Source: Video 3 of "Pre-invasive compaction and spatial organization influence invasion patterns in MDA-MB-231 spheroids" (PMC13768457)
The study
The authors grow multicellular spheroids of the human triple-negative breast cancer line MDA-MB-231 (3,000 cells per well, round-bottom ultra-low attachment 96-well plates, 72 h), normally add a basement membrane extract and collagen gel (Invasion Matrix), and film the spheroids and the surrounding extracellular matrix.

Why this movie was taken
It follows one spheroid and the matrix around it. The text implies, but the caption does not state, that Invasion Matrix was added. Phase contrast, 4x objective, stitched montage of the well, single panel; there is no fluorescent marker. The black arrow and white triangle are drawn overlays indicating matrix-associated landmarks (high-contrast fibre intersections or granules) chosen for tracking. Images are 119 min apart, shown at 1 per second. The caption gives 92 h in total, but the file holds only about 35 distinct images (roughly 67 h at that interval), so the exact span is unsure. No clock is printed. Scale bar 500 µm.

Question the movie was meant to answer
What, if anything, happens over time to the matrix around the spheroid, and where and when?

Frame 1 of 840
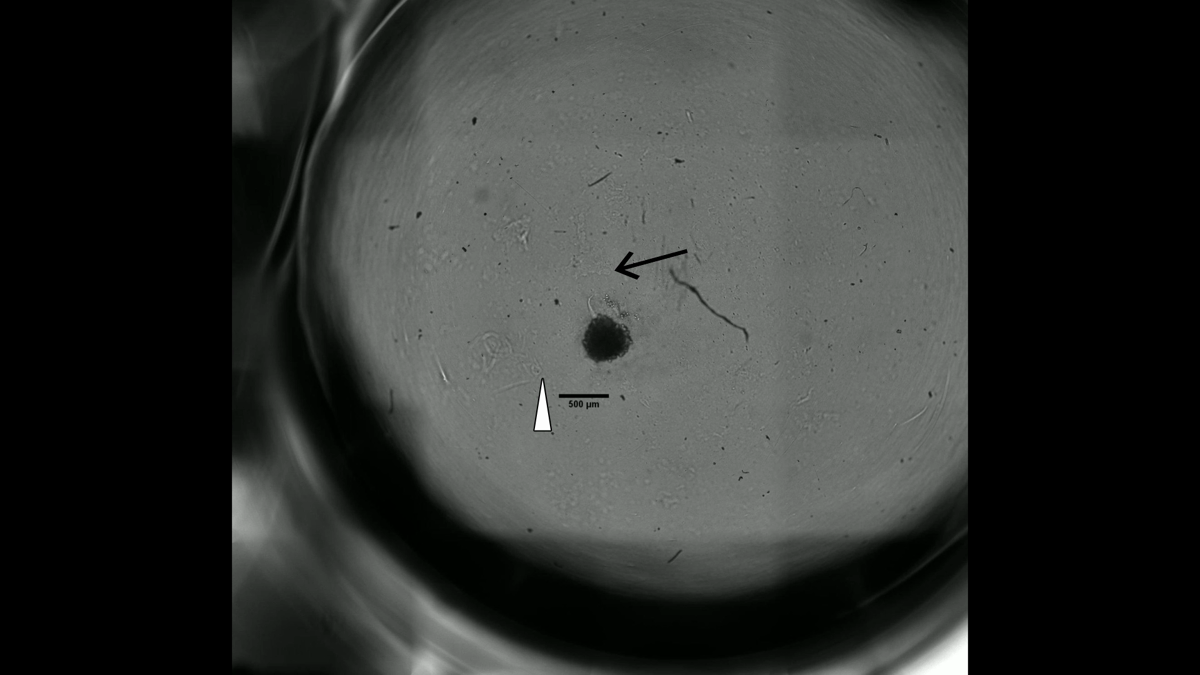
The spheroid is a compact aggregate of MDA-MB-231 cells, probably sitting in a soft gel of basement membrane proteins and fibrillar collagen, although the caption does not confirm that the matrix was added. These mesenchymal-like cells adhere to one another weakly. In other collagen cultures they grip fibres through integrins, pull on them by actomyosin contraction, and cut them with membrane-bound matrix metalloproteinases. Traction draws fibres inward and can align them into radial tracks, while proteolysis and migration open paths for invasion. The matrix is not labelled, so the pale, low-contrast fibres within it must serve as tracers of its deformation: the arrow points to a wavy fibre lying across the radial direction, the triangle to a small looped one. The sharp dark fibre and granules are poorer tracers, because debris resting on the well floor would stay still even if the gel above it moved. Inward movement of the pale fibres that is strongest near the spheroid would point to cell traction, whereas a uniform shift of everything would suggest drift.

At this starting point the spheroid is dense enough to block most light, roughly 500 µm across and nearly round, with a slightly rough edge and a small patch of loose cells or debris on the arrow side. No invasive strands extend from it, and the surroundings show no obvious radial alignment. The two marked fibres lie roughly 0.7 mm from the spheroid centre, on different sides.

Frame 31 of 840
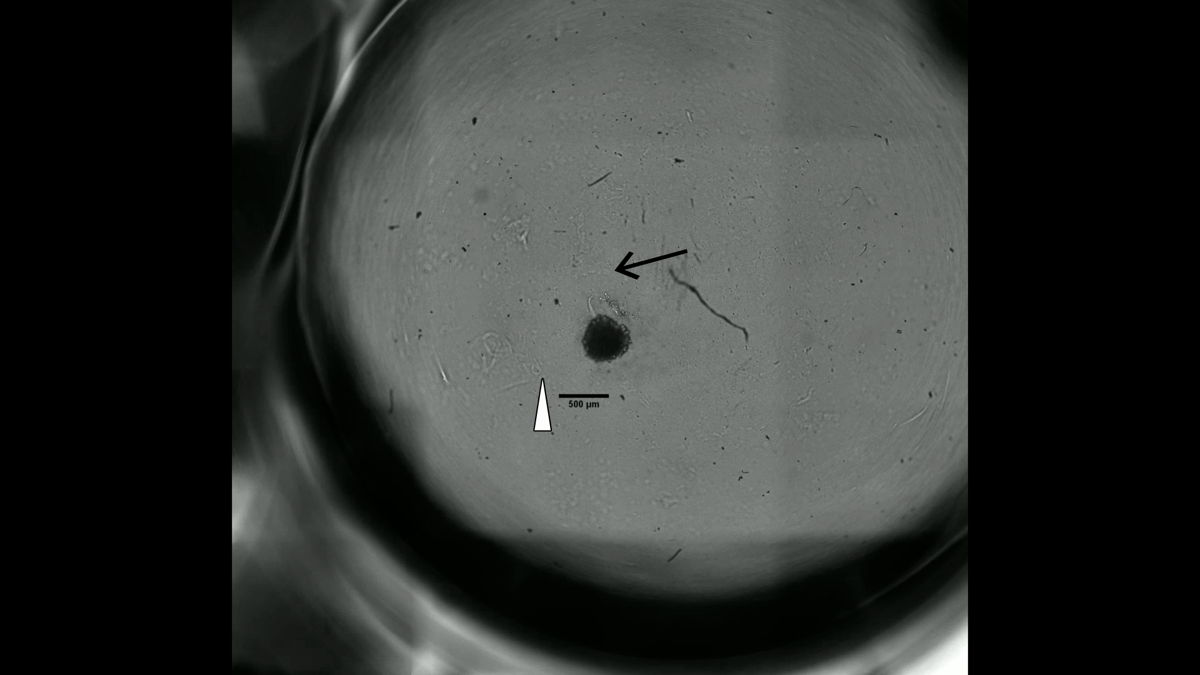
Over roughly the first two hours, the spheroid has not measurably deformed its surroundings. The two marked landmarks, the long dark fibre beside the spheroid and the granules farther out all keep their positions, so neither inward traction nor whole-gel drift is evident. The spheroid keeps its diameter and sends out no strands. Individual rounded cells stand out a little more at its rim, which could be early loosening of the surface layer, but a small focus change would look the same.

A lag like this is plausible: cells probably need time to form integrin adhesions and build enough actomyosin tension before pulling travels through the fibre network. Any such early gripping would be too small to see at this magnification. The only obvious change is in light at the well wall, which is optical.

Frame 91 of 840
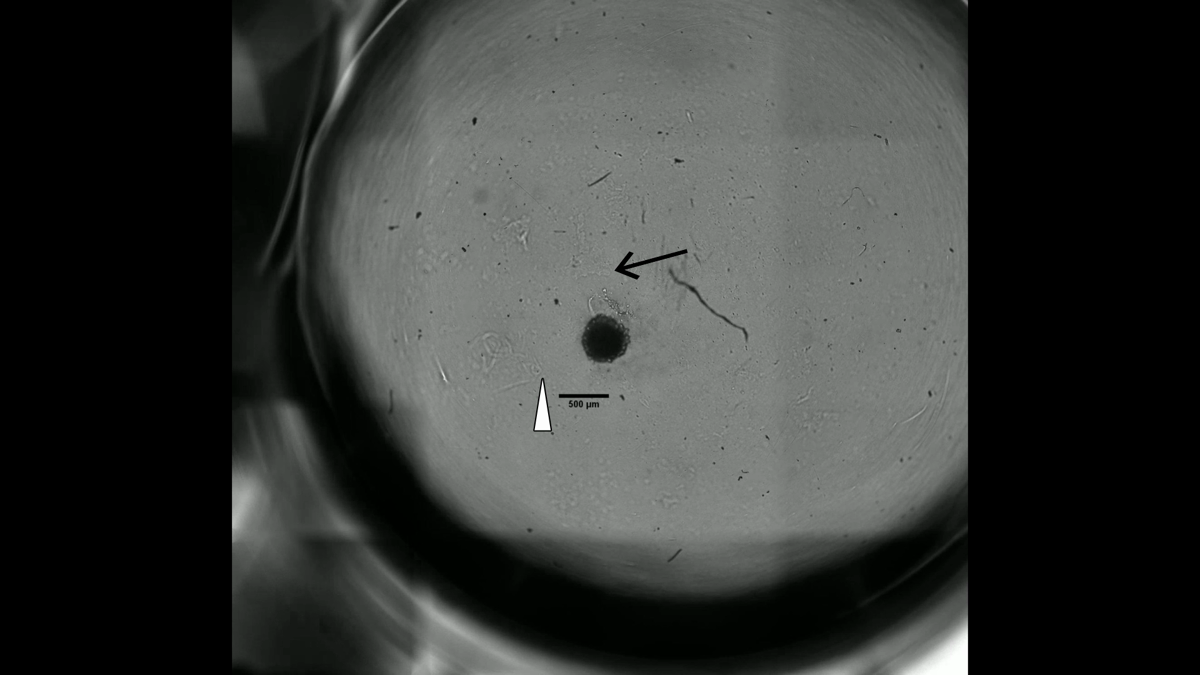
By about six hours, the spheroid still exerts no pull that this movie can resolve. Both landmarks, the long dark fibre and the granules nearest the aggregate keep their positions to within roughly 10-20 µm, and the spheroid keeps its place and its diameter of about 500 µm. With near and far tracers equally still, neither local traction nor settling of the whole gel is evident.

The spheroid's rim looks slightly smoother, and the loose cells or debris on the arrow side now resolve as separate bright, rounded bodies. This does not support the earlier suggestion that the surface layer was loosening; the cells may be packing together more tightly, but a small focus change could produce both differences. No cells extend strands into the matrix. Cells may already be attaching to fibres and building tension, but any resulting strain remains too small or too local to see at 4x.

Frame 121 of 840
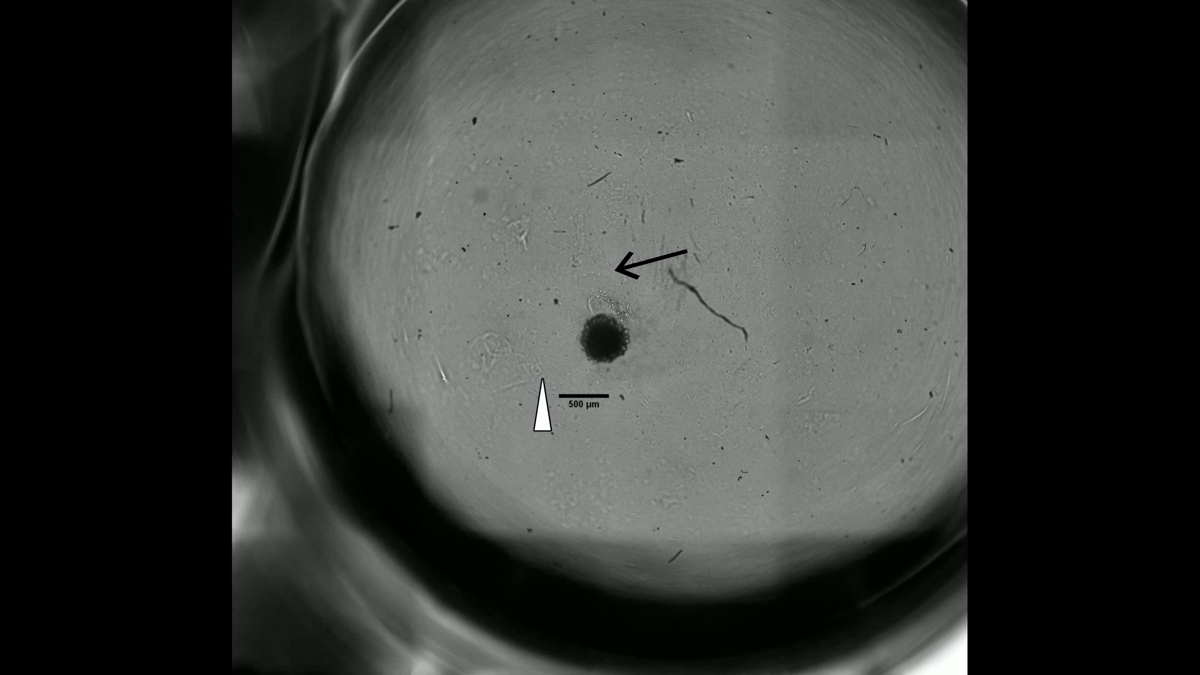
At about eight hours, the spheroid still has not pulled its surroundings inward by a measurable amount. Both marked fibres have kept their positions to within roughly 10 µm, and the more distant inclusions are equally still, so any traction remains at or below what this movie can resolve.

The surface cells give the only hint of activity. The rim looks lumpier again, with rounded cells or small cell groups standing out, and the loose patch on the arrow side has changed from a few distinct bright bodies into a more diffuse, granular cluster. Cells at the edge may be loosening and rearranging, or loose cells and debris may be shifting. Because the rim also roughened and smoothed earlier, a focus change remains possible, and this does not support the idea of progressive tightening. The spheroid stays about 500 µm across, and no cell strands enter the surrounding material, so neither bulk compaction nor invasion is evident.

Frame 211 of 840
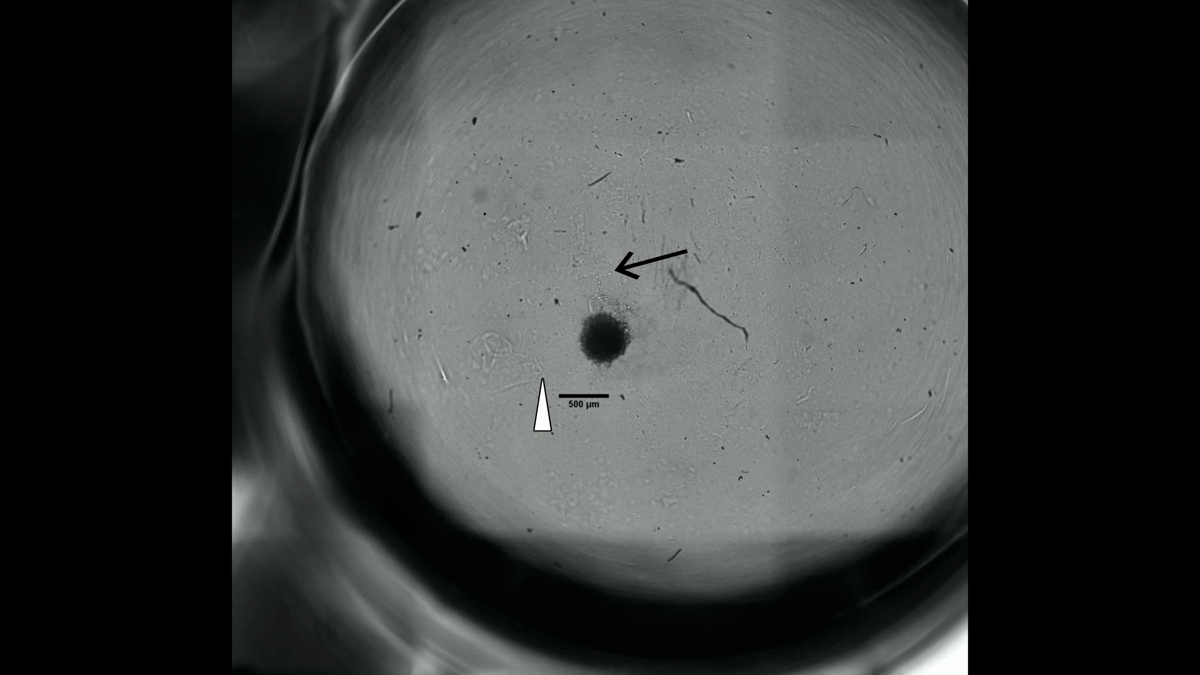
At about 14 hours, the spheroid's edge cells begin to interact more actively with their surroundings, and the matrix on the arrow side gives its first faint sign of being drawn in. The rim has changed from rounded bumps to a finer, more ragged fringe of short projections, as expected if surface cells are spreading and extending protrusions. On the arrow side, a chain of small bright bodies has advanced stepwise out of the loose patch and now reaches the wavy fibre at the arrow. This steady advance over successive images favours cells crawling outward, perhaps along fibres, over debris or focus.

The wavy fibre itself now sits about 10 µm nearer the spheroid than at the start. That is close to the limit of resolution, but dark granules beside it have not moved, so drift does not explain it. The looped fibre at the triangle has moved no more than about 10 µm, and distant inclusions not at all. Early traction, probably by edge cells or by the chain itself, could produce this. The fringe is too short to call sustained invasion.

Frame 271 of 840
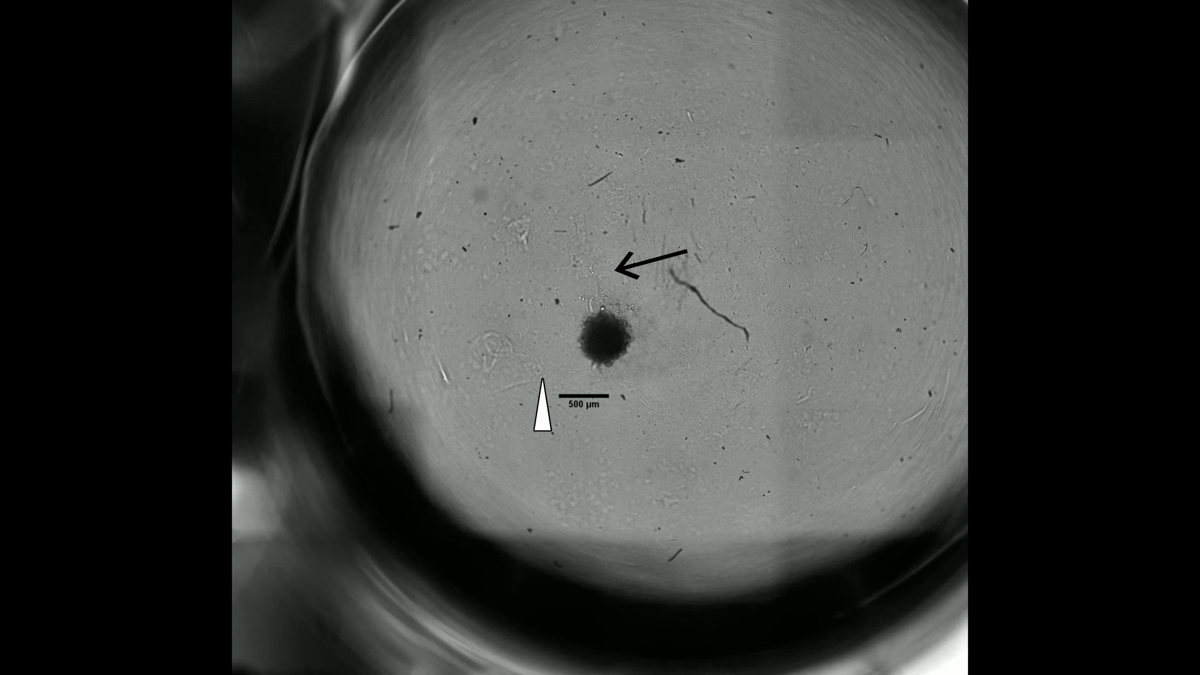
By about 18 hours, the spheroid's surface cells are still loosening and reaching outward, while the arrow-side matrix creeps inward. The uneven fringe persists around much of the rim, with small knobs on the side away from the arrow and a bright, rounded body, perhaps a rounded cell, at the edge facing it. The fringe makes the aggregate look marginally wider, and no long strands have formed.

The leading bright bodies on the arrow side have gone further: they now lie nearly 100 µm beyond their previous position, past the wavy fibre, with a thin dark line trailing back to the loose patch. A second pair has appeared beside the patch. Continued outward movement supports cells leaving the aggregate, probably in advance of the denser rim.

The wavy fibre is now about 15 µm nearer the spheroid than at the start and the looped fibre at the triangle about 10-15 µm nearer. Because they lie on different sides, and distant inclusions stay put, both moving toward the spheroid favours traction over drift, though each step is still small. Edge cells or the outlying cells may be pulling; the movie cannot say which.

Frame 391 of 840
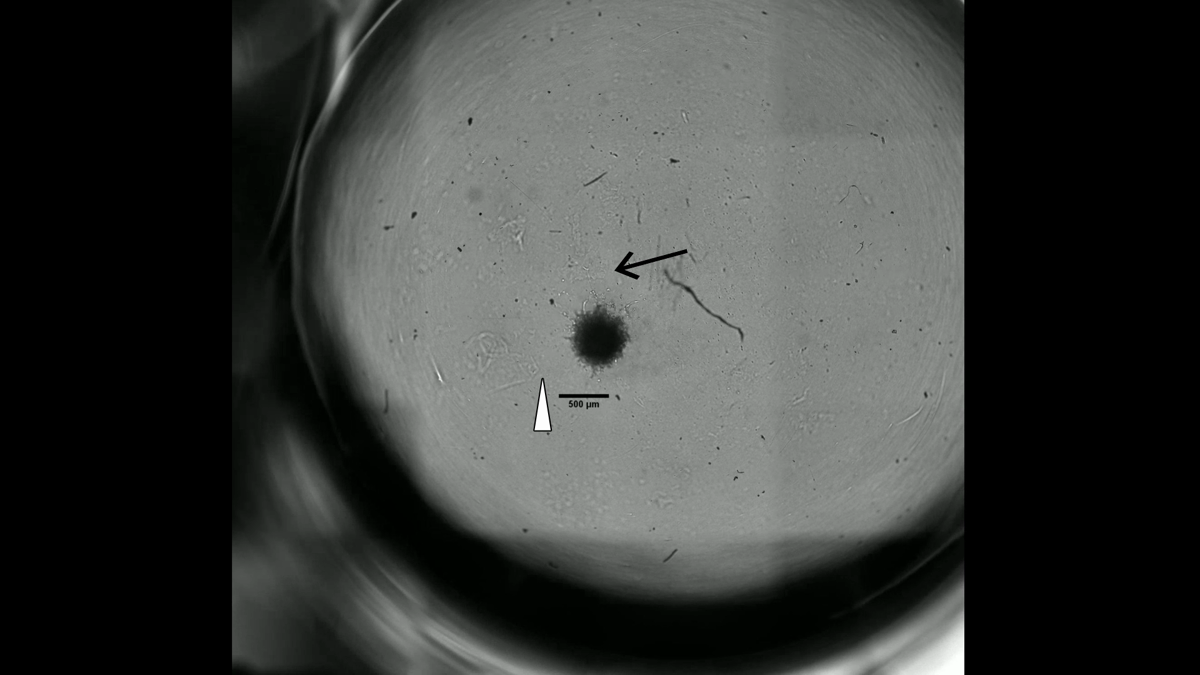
The spheroid's edge cells are now invading their surroundings: by about 26 hours, fine spikes radiate from most of the rim, reaching roughly 50-100 µm beyond the dense core. The fringe lengthened gradually, becoming clearer in the second half of this interval. Its persistence and growth favour real cell protrusion over the focus change I considered earlier. Individual cells or short strands are probably elongating along fibres, gripping them through integrins and perhaps clearing a path with matrix metalloproteinases, though neither activity is visible here. The arrow side has the broadest granular fringe, where the earlier loose patch lay, with scattered bright bodies beyond it.

The matrix is being drawn in as the spikes grow. In the latest image the whole field, well wall included, jumps by about 50 µm, which is a registration or stage shift; once this is discounted, the wavy fibre at the arrow lies about 30-40 µm nearer the spheroid than at the start and the looped fibre at the triangle about 20 µm nearer, while granules farther out are unmoved. Outward protrusion and inward matrix displacement therefore advance together, with the displacement largest on the side where cells left first.

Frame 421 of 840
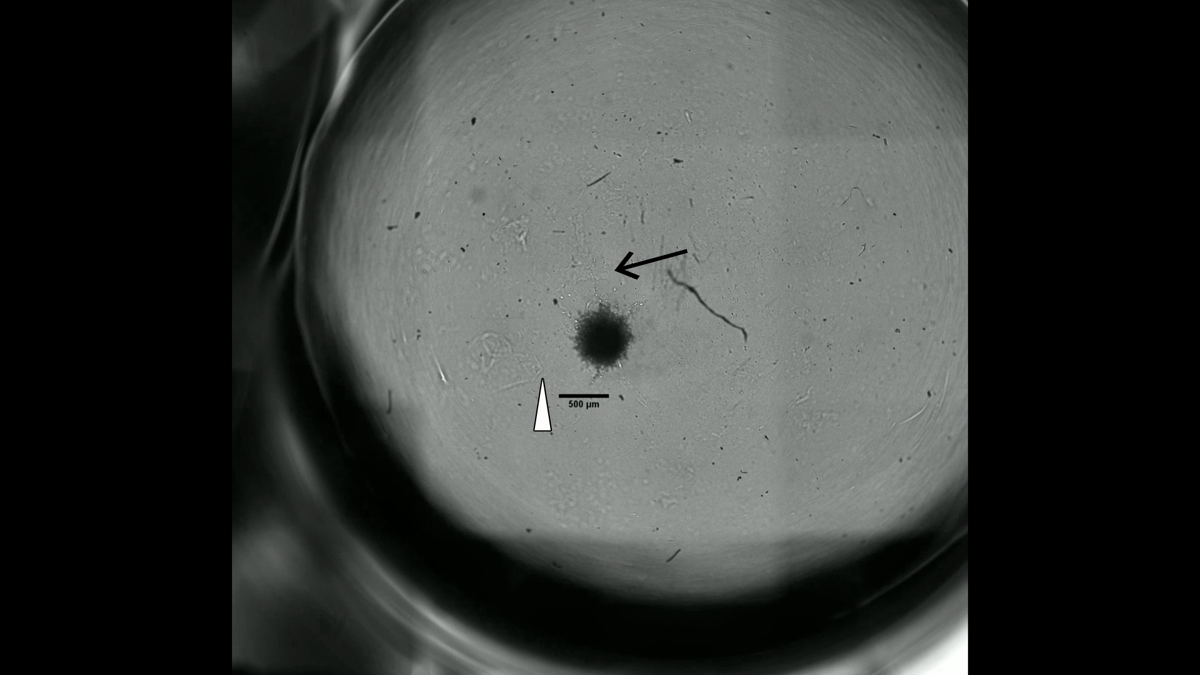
The invading cells now line up more clearly along radial paths on the arrow side, where the loose patch lay. By about 28 hours, beaded lines that were already faintly present in the previous images stand out as a loose fan diverging from the rim, some reaching perhaps 150-250 µm beyond the dense core. Elsewhere, the spikes remain short. The beads are probably cells or loosely linked cell rows moving along fibres, as in other collagen cultures, where cell traction aligns fibres and following cells reuse the path. Fibres gathered into lines, or old debris drawn along them, could look similar, and focus may account for part of the gain in clarity over this one interval.

The whole field has shifted back by about 35 µm, which again is registration. Relative to fixed granules, the wavy fibre at the arrow has gained only a few micrometres more, for roughly 30-45 µm of inward displacement since the start, and the looped fibre at the triangle about 20-25 µm. The pull thus continues slowly on both sides, stronger on the arrow side, which also carries the longest lines of cells.

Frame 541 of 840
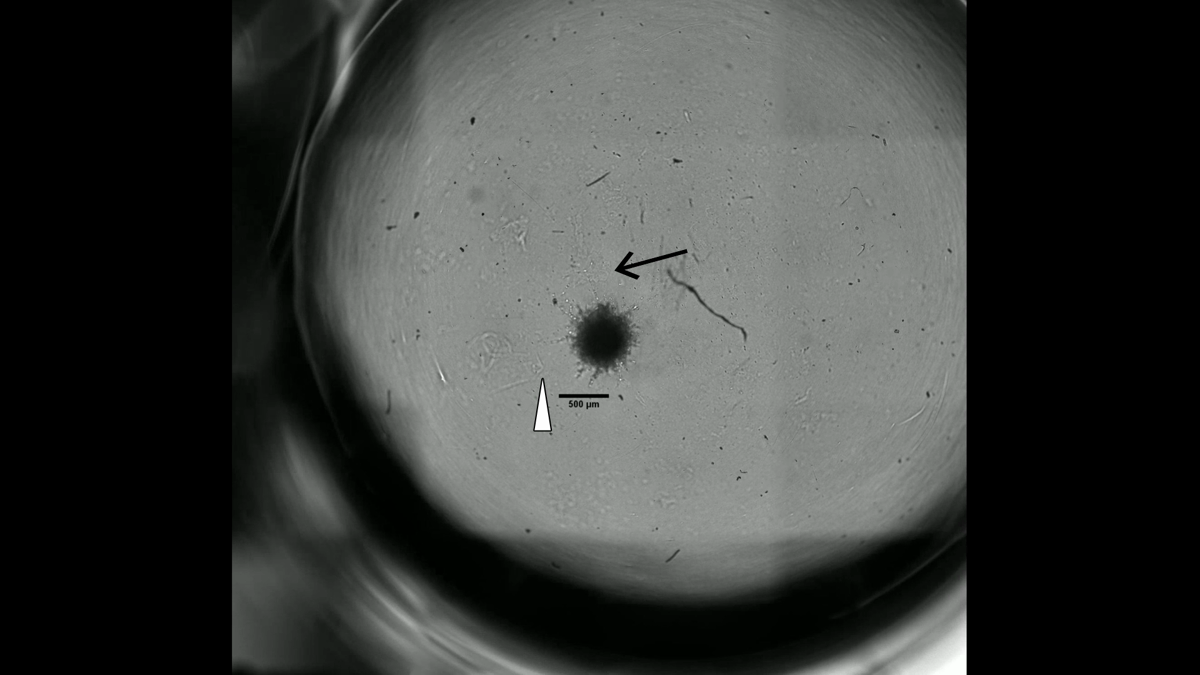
Invasion is spreading around the whole spheroid, and the matrix is being pulled in faster. By about 36 hours, strands from most of the rim have grown thicker, more branched and longer, many now reaching roughly 100-150 µm beyond the dense core, including on the side away from the arrow where they were short. On the triangle side a thin, beaded strand has started out from the rim. The growth is gradual, as expected if edge cells advance while others follow along the same openings, probably by combining adhesion, contraction and matrix cleavage, none of which is visible directly. The dense outline has widened rather than shrunk, so the outgrowth has not visibly depleted the aggregate.

On the arrow side, parts of the beaded fan are less distinct, but rows of small rounded bodies still lead out from the rim beside the dark granule, so those paths persist at least in part.

The wavy fibre at the arrow now lies about 55-70 µm nearer the spheroid than at the start, having covered some 20-30 µm in this interval, roughly 3 µm per hour. The looped fibre at the triangle has moved about 30-45 µm in all. Gel on the remaining sides moves less, and material more than about 1.5 mm from the centre does not move. Convergence from different sides, fading with distance, is what traction centred on the spheroid predicts.

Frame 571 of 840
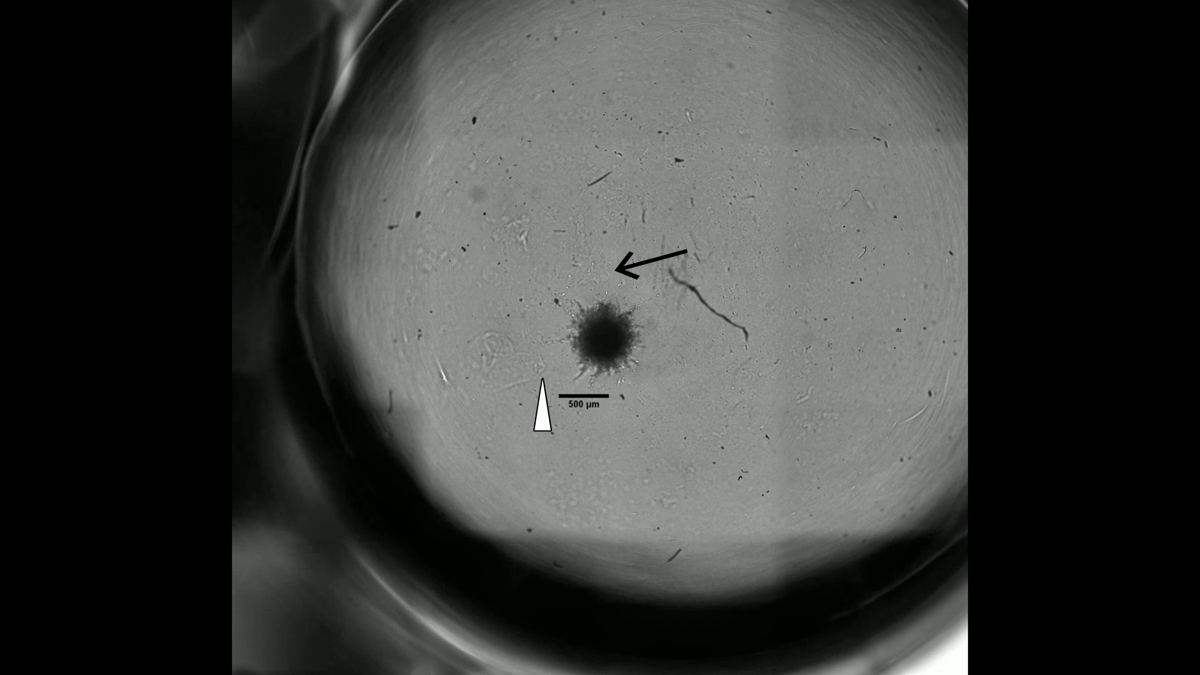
The invading cells continue along the paths they have already opened, with only a modest change over this single interval to about 38 h. Strands still surround the spheroid and reach roughly 100-150 µm beyond the core. Several look slightly darker and thicker at their bases, as if more cells are entering behind those at the tips, though a small focus change could do the same. On the arrow side, the small rounded bodies near the rim are less distinct and short, dark strands stand out instead. Rounded cells may have elongated into the matrix there, but single cells cannot be followed at 4x. The thin strand on the triangle side persists and points toward the upper end of the looped fibre.

The whole field shifts by about 10-20 µm, which is registration. Beyond that, both marked fibres have moved perhaps 5 µm closer to the spheroid, bringing the wavy fibre to roughly 60-75 µm and the looped one to about 30-50 µm of inward displacement. A step that small proves little alone, but it continues the earlier trend: strands go out while the gel around them is hauled in.

